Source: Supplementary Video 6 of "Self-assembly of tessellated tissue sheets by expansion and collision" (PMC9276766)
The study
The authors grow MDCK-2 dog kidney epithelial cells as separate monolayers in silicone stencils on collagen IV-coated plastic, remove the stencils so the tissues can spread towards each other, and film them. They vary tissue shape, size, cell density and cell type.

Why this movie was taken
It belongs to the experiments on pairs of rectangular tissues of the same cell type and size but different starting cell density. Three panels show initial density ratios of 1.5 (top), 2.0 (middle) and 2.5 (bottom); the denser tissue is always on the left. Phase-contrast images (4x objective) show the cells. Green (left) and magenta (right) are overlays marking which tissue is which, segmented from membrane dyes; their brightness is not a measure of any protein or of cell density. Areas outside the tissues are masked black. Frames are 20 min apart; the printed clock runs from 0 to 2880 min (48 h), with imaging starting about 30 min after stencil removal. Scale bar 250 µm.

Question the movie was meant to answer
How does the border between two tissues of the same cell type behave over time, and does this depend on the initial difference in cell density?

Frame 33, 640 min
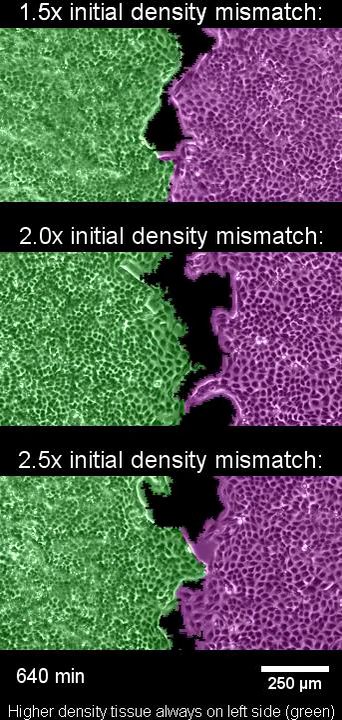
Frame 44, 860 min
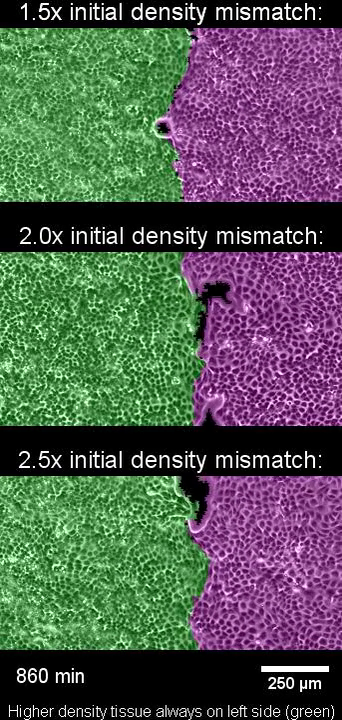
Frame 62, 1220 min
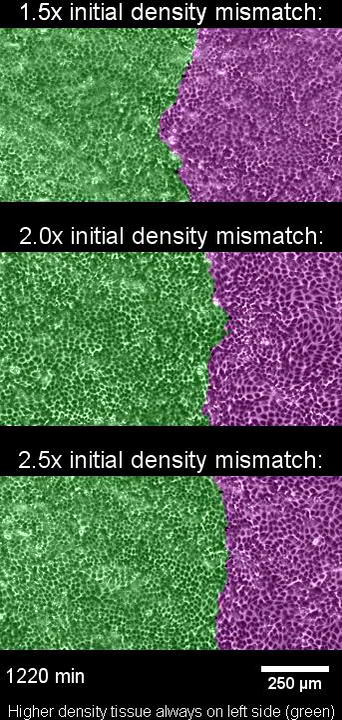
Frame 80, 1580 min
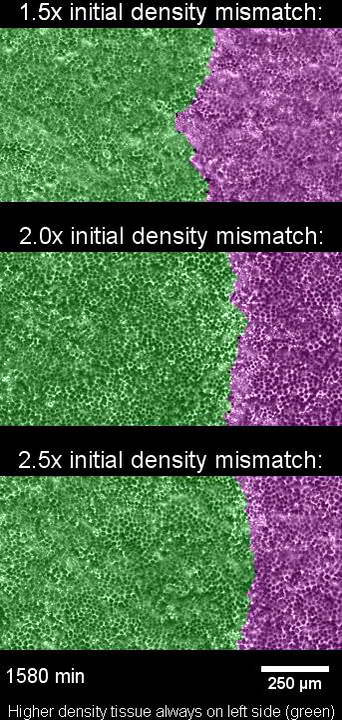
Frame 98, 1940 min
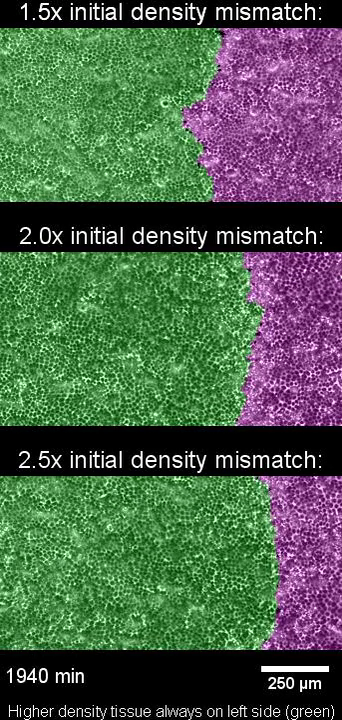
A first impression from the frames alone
The far side of the 1.5 sparse tissue drifts away before its border moves: pull as well as push?. Seen: the 1.5 border gains only about 10 µm by 1040 min, slips back nearly as far, and begins sustained motion only from about 1240 min. Deeper sparse cells already drift away from the border by 1100-1220 min, and packing at the border looks matched. Inference: if the dense sheet pushed first, motion should start at the border and spread outward. Deep motion preceding the border instead suggests that the sparse sheet is drawn toward its own free outer edge, and the dense sheet follows through the new junctions. The outer edge is out of view.

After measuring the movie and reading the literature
Sparse sheet's interior turned back before its border
After two kidney-cell sheets met, cells deep in the sparser sheet sometimes turned away hours before the seam moved, but in other pairs the cells at the seam turned first, so the order alone does not show that one sheet pulls the other.

The tests that would show pulling (force maps, a blocked outer edge) cannot be run on these movies, and one check I could run went against a general rule. What remains is a confirmed but uneven piece of kinematics.

In the 1.5 pair the border creeps forward, stalls, slips back about 8 µm and moves steadily from about 1240 min. Between 1080 and 1200 min it retreats at 3.6 µm/h while sparse cells 250-350 µm away already leave at 6 µm/h. Deep cells reverse at about 1060 min, seam cells at about 1230. This order holds in 12 of 12 analysis settings, though resampling rows supports it with probability only 0.54-0.98. Stage drift is excluded.

Other pairs disagree among themselves. The Video 5 density pair is far-side-first in 12 of 12 settings. The 2.0, 2.5 and width pairs are border-first in 12 of 12 each. The Video 5 matched pair is weak, the Video 7 control mixed, blebbistatin untestable. In Video 2, two equal tissues seen whole, the right tissue is far-side-first and the left leans the other way. I had first read that kymograph as mirror-symmetric; the onset times do not bear that out.

The simplest account is that each sheet's outer half keeps flowing outward and takes over its inner half, and that seam cells turn early or late depending on what the seam is already doing. Where the border advances from contact, its neighbours have reversed early; where it stalls or slips, they turn last. That fits 5 of 5 clear panels, but Video 7 does not fit neatly and the account was made after seeing the data.

Does the sparse sheet pull? Seam cells turning last argues against dense-side push as the trigger in the 1.5 pair. The paper's Supp. Fig. 4 adds that density gradients at collision are near zero for ratios 1.5-1.8. But the dense interior was moving toward the border at 11 µm/h at the same time, and an equal tissue shows the same order without dragging its partner. Timing cannot decide.

The source plots the basic sweep in Fig. 2e, undescribed, and models border motion as pressure-driven. Inward-moving velocity fronts in free MDCK tissues are published. What is left as new is a possible change of order with density ratio, resting on five density-mismatched pairs, one of them mixed, with two non-density cases against it. Aligning the authors' 16 additional pairs to fusion would settle it.

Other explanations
1. Pull: the sparse sheet, drawn to its outer edge, drags the dense sheet. For: far-side-first order in the 1.5 pair, Video 5 density pair and Video 2 right tissue; Supp. Fig. 4 shows gradients near zero at collision for ratios 1.5-1.8 (6 pairs, about -100 to +120, 2 positive) although borders there ended over 100 µm away. Against as sole cause: dense interior at +11 µm/h in the same window; Video 2's right tissue shows the order with no net drag of its partner. Pull contributing: plausible, untested. As sole cause: about 10%.

2. Push from the dense sheet, as in the paper. For: border-first in 2 of 2 pairs at ratio 2.0 and above; displacement and gradient rise with ratio. Against as the trigger in the 1.5 pair: seam cells turn last. Sole cause at 1.5: about 10%.

3. Chance velocity swirls in a field 630 µm high. For: row resampling of the 1.5 pair gives P as low as 0.54; a half-panel without the order; Video 2 left quarters disagree. Against: Video 5 density pair is stable in every setting. About 15% for the 1.5 pair.

4. Drift or overlay artefact: excluded as main cause. Video 5 has 3-4 µm/h jitter, smoothed.

5. Hole closure at the notch: may cause the 8 µm slip, not deep-cell reversal.

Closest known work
Nearest: PMC9276766 (source, opened by passages). Same system; Fig. 2e plots the lobe closing from outside. Left over: the order in single pairs and its variation between pairs.

PMC7498264 (opened by passages): in freely expanding MDCK tissues a front of speed and radial velocity travels to the centre at about 90 µm/h. Same inward spread of outward motion; no collision.

PMC5990758 (opened by passages): velocity waves travel backward from a free front; front cells are modelled as pulling followers. No proliferation, no collision, much faster waves (about 10 µm/min). It cites earlier work on released strips and colliding monolayers that I did not open.

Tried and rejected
My earlier reading that both equal tissues of Video 2 show mirror-image inward fronts: rejected by a check (right 4 of 4 quarters later at 70 µm than at 470 µm except small in one, 820 against 740; left border-first on average, P(near later) 0.06-0.22, one quarter opposite). Rigid drift: rejected. Cross-correlation lag: zero-lag r already 0.85 in the 1.5 pair, not used. Onsets beyond 400 µm in the 2.0, 2.5 and width panels: unreliable. Near-border onsets in the Video 5 matched panel hit the search limit under one rule. Static text and scale-bar rows excluded in Video 5.

